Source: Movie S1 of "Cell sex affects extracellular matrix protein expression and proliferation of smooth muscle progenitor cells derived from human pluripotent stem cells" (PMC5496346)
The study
The authors turn male and female human pluripotent stem cells into smooth muscle progenitor cells with one standard protocol, and compare the sexes and the response to estrogen.

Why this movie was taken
It is a functional check of the cells. Those shown come from HuF1, a male induced pluripotent stem cell line made from adult skin fibroblasts, and were taken on to terminal smooth muscle cells with 5 days in differentiation medium. In this assay cells are treated with 100 µM carbachol, a drug used to test smooth muscle function, and cell surface area is compared before and 10 min after. Single panel, no fluorescent marker; the frame label reads Ph (phase contrast), 10x objective, on a Nikon Biostation. Scale bar 10 µm. The methods give one image per minute for 10 min, but the file has 22 frames and no printed clock, so the true interval and the moment of drug addition are unsure.

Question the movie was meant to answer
Do the outline and the area covered by each cell change during the recording, in which cells, and how?

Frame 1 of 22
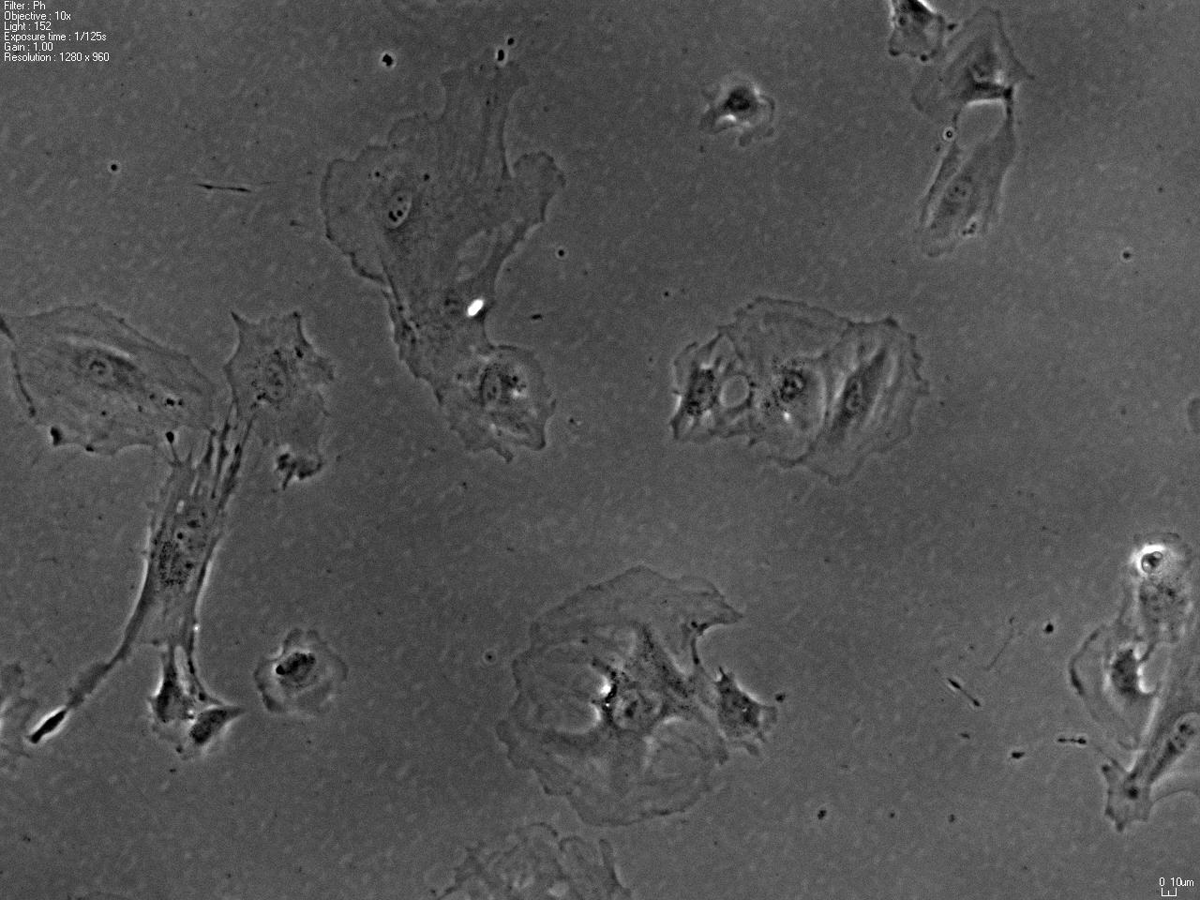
These are smooth muscle cells derived from a male iPSC line, sparsely plated so that each can shorten against its own adhesions. In smooth muscle generally, carbachol activates muscarinic receptors, chiefly M3; Gq signalling releases stored calcium, calmodulin switches on myosin light-chain kinase, and RhoA/ROCK sustains tension by restraining myosin phosphatase. Actomyosin then pulls on focal adhesions. On a rigid substrate a cell loses area only if its margin slips, peels or folds inward, so area reports contraction indirectly, and a cell that holds its adhesions could generate force with little change in outline.

At this point most cells are well spread and anchored: the three-cell island right of centre and the large group below it have broad, thin lamellae around thicker nuclear regions, with scalloped edges that suggest tension between discrete adhesion sites. The population is mixed. An elongated cell at left stretches between neighbours on straight, taut processes, a few small cells are compact, and one at the right edge is rounded and phase-bright, so it is already poorly spread. Streaks within some cells are probably actin bundles, but phase contrast identifies neither contractile proteins nor receptors. Whether carbachol is already present is unknown, so this is a starting reference rather than a proven resting state.

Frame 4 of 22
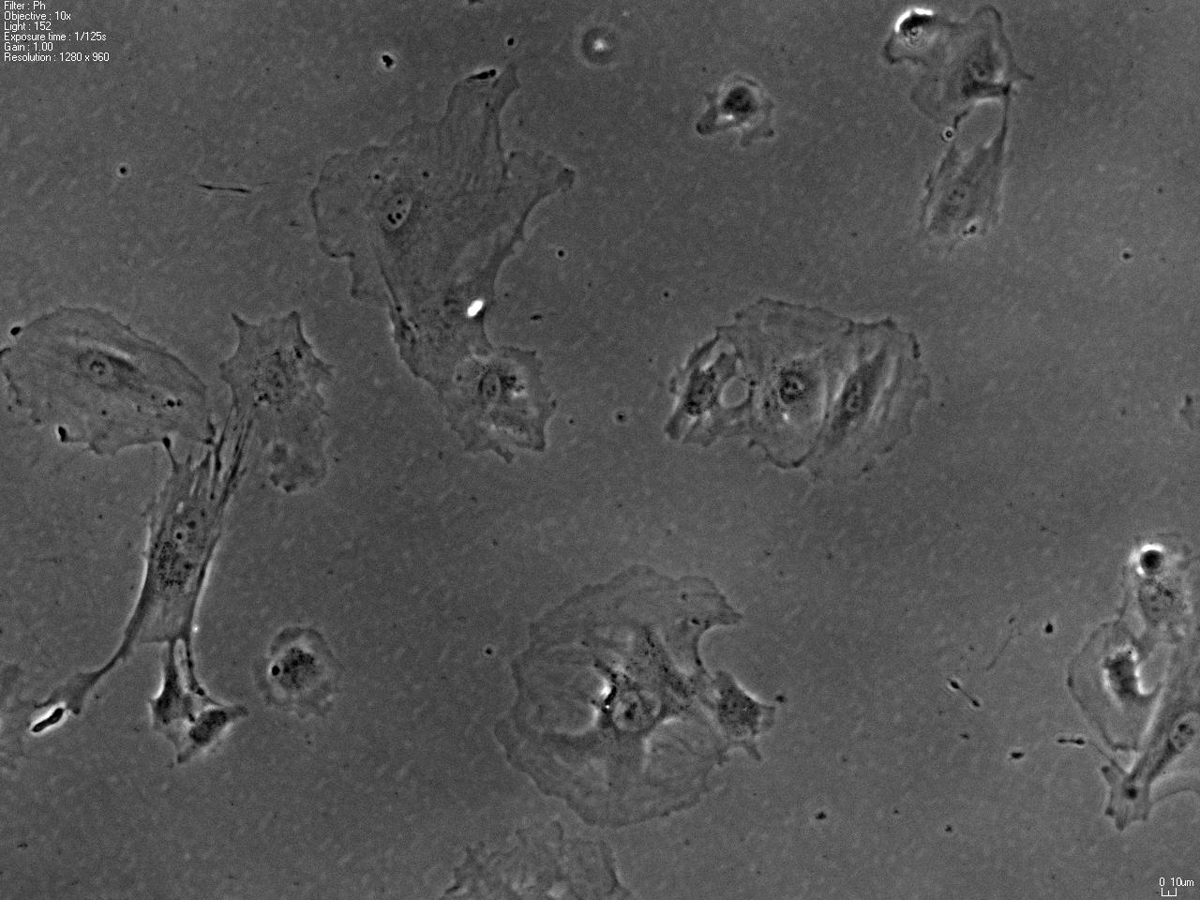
The cells are remodelling their margins locally, each on its own schedule, rather than shortening together. The large lower group and most of the three-cell island keep almost the same footprint, so their adhesions are holding, whatever tension they carry.

Elsewhere, gain and loss occur side by side. In the large upper-left group, one thin lamella edges outward while the opposite lobe draws into a point and part of the far edge folds into a dark ridge. Just above the elongated cell, a neighbour's crumpled flap flattens out again, which is spreading, not contraction. The lower cell of the upper-right pair narrows slightly. Its partner's upper neighbour thickens abruptly into a phase-bright mass in the last step, probably because a margin let go and actomyosin gathered it up.

Actin-driven ruffling and protrusion balanced against myosin pull could explain this mix. Ordinary motility would look the same, so it is not yet evidence of a carbachol response.

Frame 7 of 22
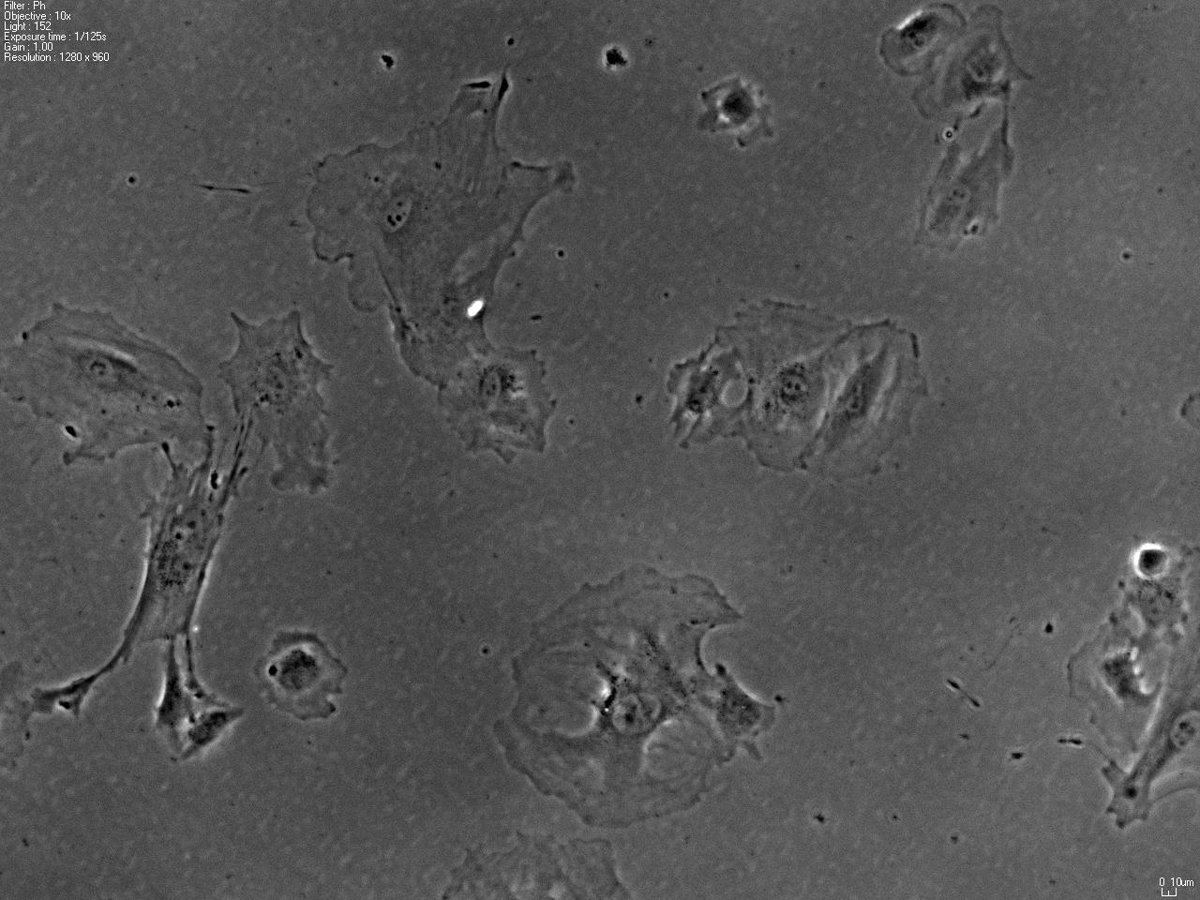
The cells are still exchanging margin locally, and gain and loss remain mixed. The topmost cell at upper right, which drew in as a phase-bright mass, now pushes smooth, rounded lamellae out on both sides. Its body stays thick behind a bright rim, so only the margin has respread: the retraction has been partly compensated, not undone.

The elongated cell also remodels its ends. At its lower-left foot the thick, bright-rimmed tip shrinks step by step and leaves a flatter, branched end, while its shaft stays taut and its body nearly unchanged in length. Its spiky neighbour's flap finishes unfolding into a flat lobe. The adjacent broad cell advances its outer margin and draws back slightly on the side facing them, a shift more than a shrinkage. Against this spreading, the large upper-left group keeps drawing its top lobe into a narrow spike beside a dark fold, and its side lobe folds along one edge.

The lower group and the island's two larger cells hold their footprints. Actin-driven protrusion and re-adhesion probably explain the spreading, though unchanged footprints cannot exclude isometric tension. No coordinated contractile response is evident.

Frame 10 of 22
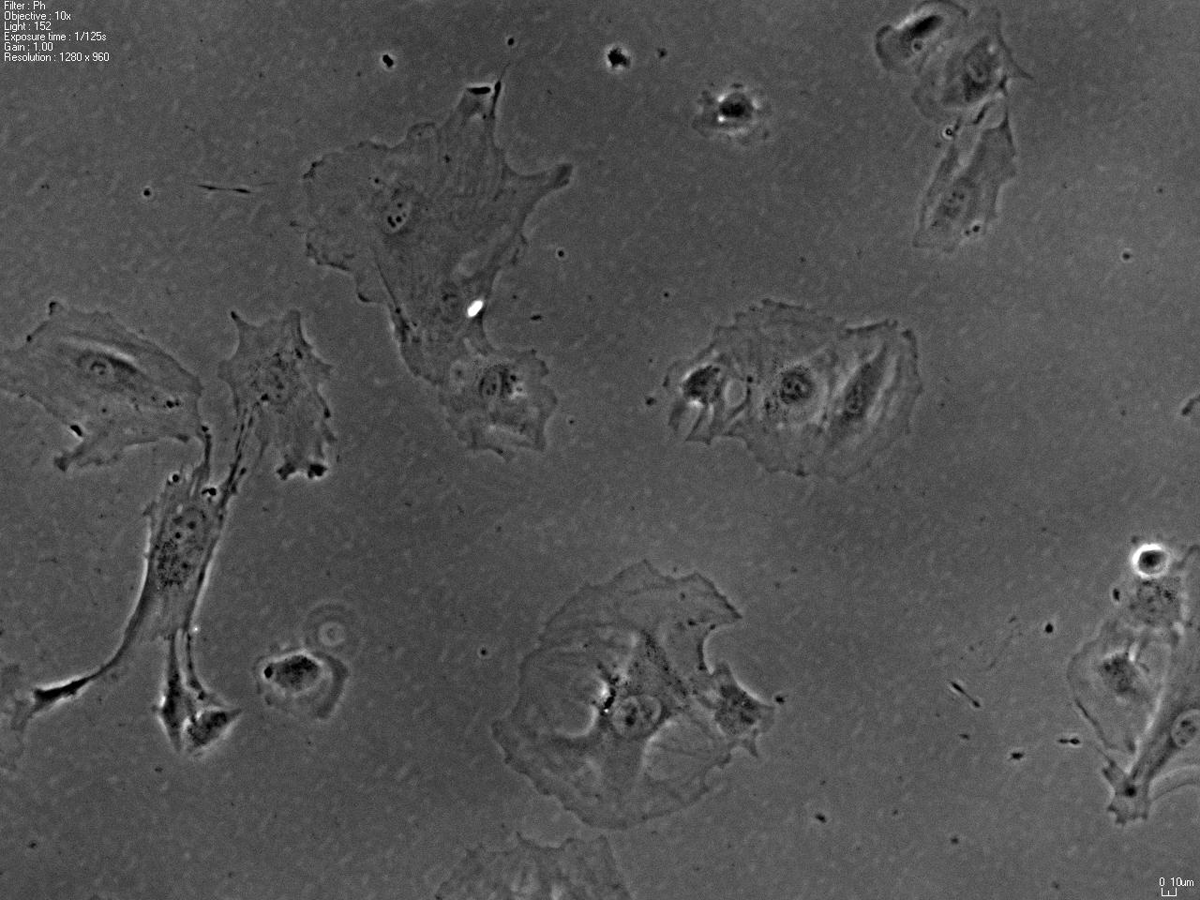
Retraction now gains ground in a few small or weakly anchored margins, while the well-spread cells still hold. The small isolated cell below the elongated one shows it best: its nearly complete ring of lamella is lost along the upper and one lateral side, leaving a crescent on the opposite flank. Such one-sided loss suggests local adhesion failure under actomyosin pull, though it could equally be repolarisation before migration.

The elongated cell's short upper processes draw back into knobs, and its forked lower foot narrows, yet its body barely shortens. The spiky neighbour's lobe, which I described as unfolding flat, thickens and folds at its tip again, so that spreading was temporary. The small spiky cell at the top also becomes more compact, with only a faint margin around it, and the island's smallest cell gathers into a rounder, denser body.

Conversely, the thick left cell of the right-edge group flattens and loses its bright halo, while the balled cell above it stays rounded. The lower group and the island's two larger cells keep their footprints, so a shared carbachol contraction remains unproven.

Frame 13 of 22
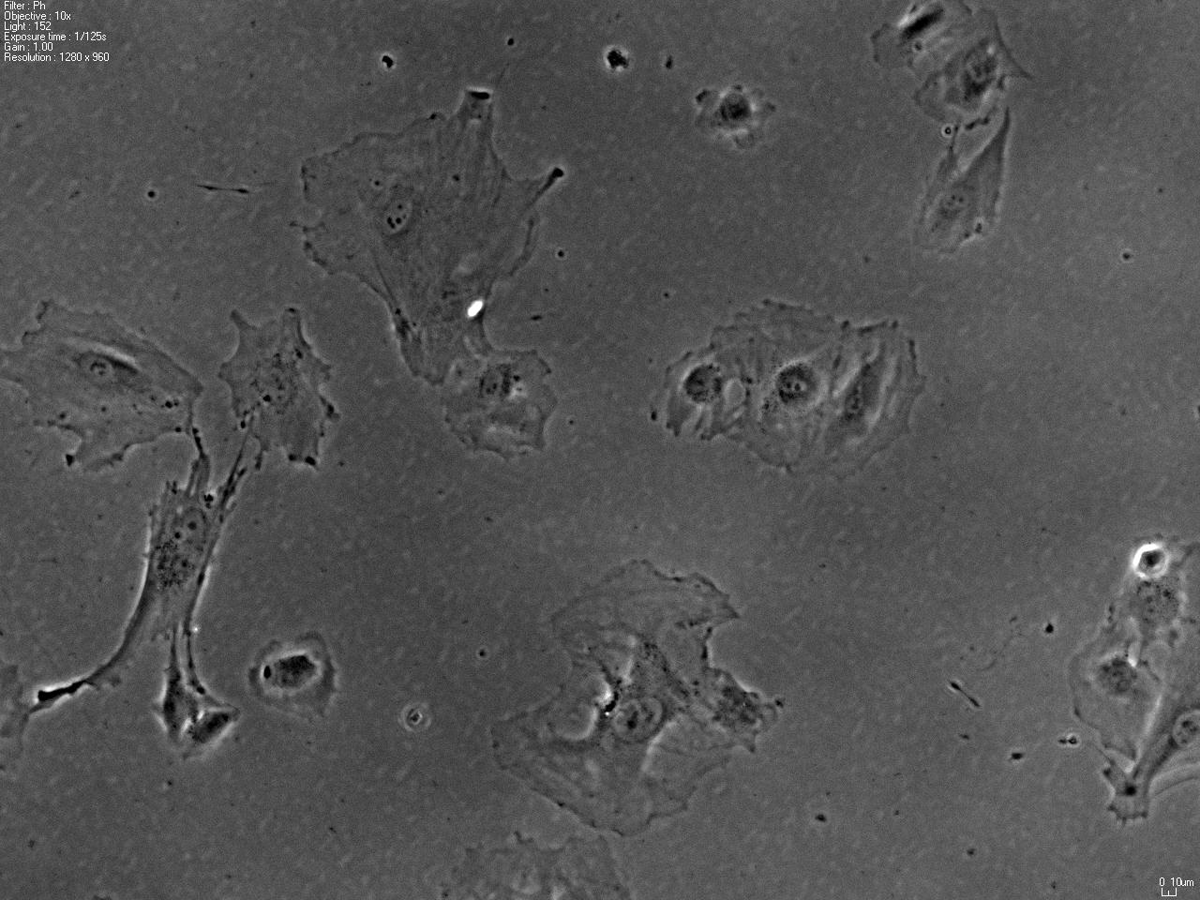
The large lower group, which had held its footprint until now, gives up a substantial piece of margin. Its flank facing the small isolated cell is still convex at first, then notches and deepens into a concave bay over the last two steps, while the lobes above and below stay spread. This pattern suggests that adhesions between two anchored regions let go and tension pulled the free edge into an arc. Carbachol-driven myosin activity could do this, but so could ordinary edge retraction.

The lower cell of the upper-right pair also narrows, its top drawing into a point as a gap opens beside a thin remaining strand. In the large upper-left group, a side lobe shrinks to a thin spike while a nearby margin advances.

Other cells spread: the small isolated cell rebuilds lamella around most of its perimeter, so its earlier one-sided loss was reversible and not committed repolarisation. The smallest cell of the three-cell island flattens too. Responses remain cell-specific, and the elongated cell barely shortens.

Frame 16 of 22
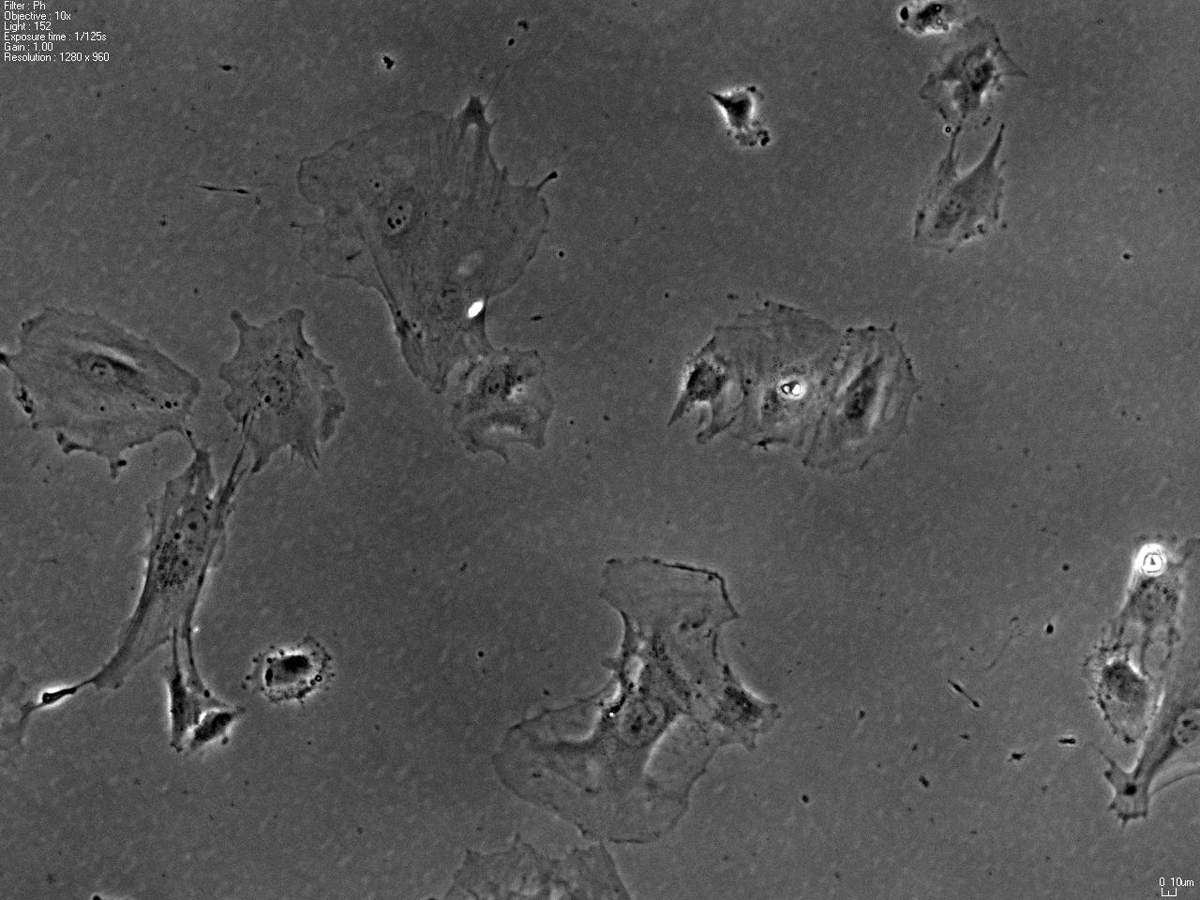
All the cells change together in the first step, which breaks the earlier cell-by-cell pattern. Change per step rises in every cell, about 1.4- to 4-fold, as the lighting shifts and a loose particle is swept away. Solution was probably added here, perhaps the carbachol; a pause with refocusing could explain part of it.

Contraction then separates the cells. The large lower group's shallow bay deepens at once into a narrow waist. The isolated cell exchanges its lamella for a beaded fringe around a dense body, covering about a third less area by the end. The topmost upper-right cell bunches, its neighbour's lamella shrinks, and the left cell of the right-edge group follows, as does the small spiky cell. Beads are probably retraction fibres or blebs, accentuated by sharper focus.

In the island's middle cell, the nuclear region condenses and then turns bright as its lower margin pulls in, so the cell body is probably mounding up.

This timing fits raised myosin tension beating weak adhesions, though fluid shear would also act on all cells at once. The elongated cell barely shortens, its spiky neighbour respreads, and the large upper-left group fills out one flank.

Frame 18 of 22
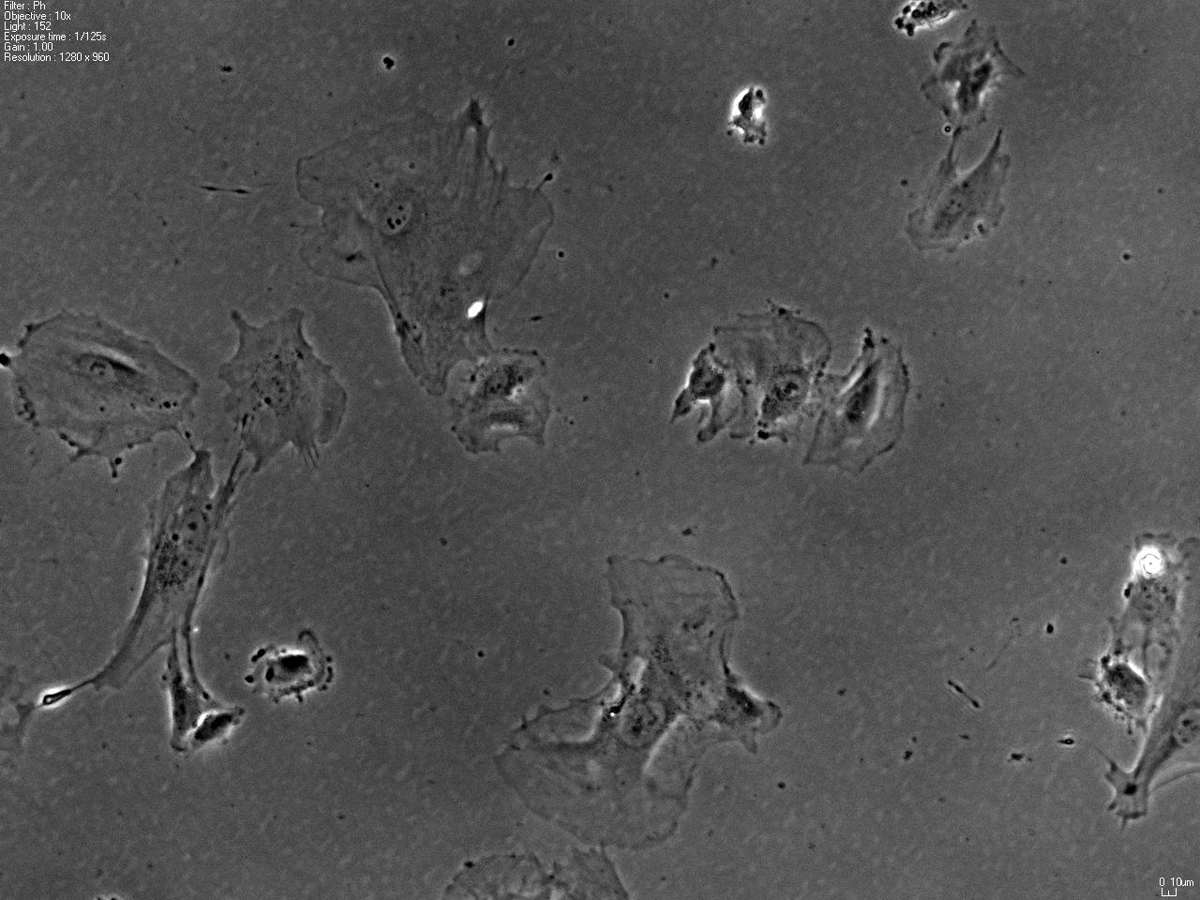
The three-cell island now comes apart, and its middle cell is being pulled in from two sides. Its lower margin, already drawn in, gathers into a dark knob, and the brief bright mound over the nucleus flattens as this edge gives way. The margin between the middle and right cells thins, then a deep cleft opens from the top, leaving a bridge at about nuclear level and faint strands below it. The right cell's upper end draws into a dark, knobbed tip, while its outer edge moves in only slightly. Tension across that contact probably outpulled the adhesions there; carbachol-driven myosin would do this, as would ordinary separation of neighbours.

The small spiky cell loses its long point in one step and stays compact and phase-bright, and the left cell of the right-edge group gathers up further. The isolated cell's beads merge into a few thick patches without much renewed spreading.

Other cells relax or protrude: the large lower group's folded upper edge flattens, and the lower cell of the upper-right pair extends its base. The elongated cell and large upper-left group still hold, so contraction remains selective.

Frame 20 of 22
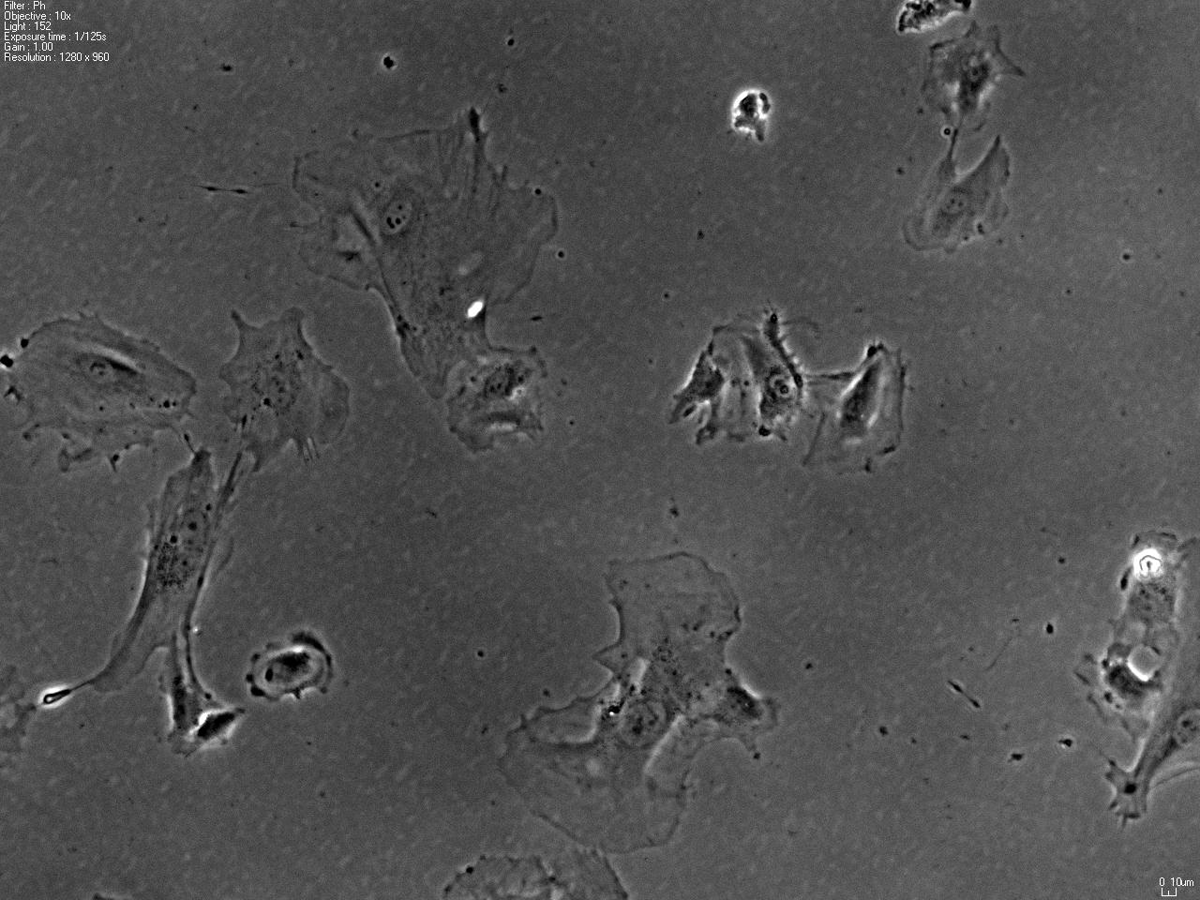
The middle cell of the three-cell island retracts furthest now, losing the lamella on the side facing its right neighbour. The edge pulls in over the first step, then gathers into a dark, knobbed ridge beside the nucleus, leaving a faint arc near its former limit, perhaps retraction fibres or membrane left behind. The broad contact thins to taut strands, so the junction still bears load while substrate adhesions fail. The right cell draws in its tip and outer edge only slightly. Myosin pull released by local detachment explains this best, with or without carbachol.

The large lower group also starts to hollow on its other flank, between its lower lobe and the compact cell body at its side, so tension is reshaping it where adhesions allow. The small spiky cell rounds further.

Recovery continues elsewhere: the isolated cell replaces its patchy fringe with a smoother, nearly continuous rim, and the left cell of the right-edge group extends a thin fan. A faint oval space beside that cell becomes rounder and bright-edged, probably a gap between neighbours whose borders thicken. The elongated cell keeps its length and spreads a thin lamella along its lower shaft.

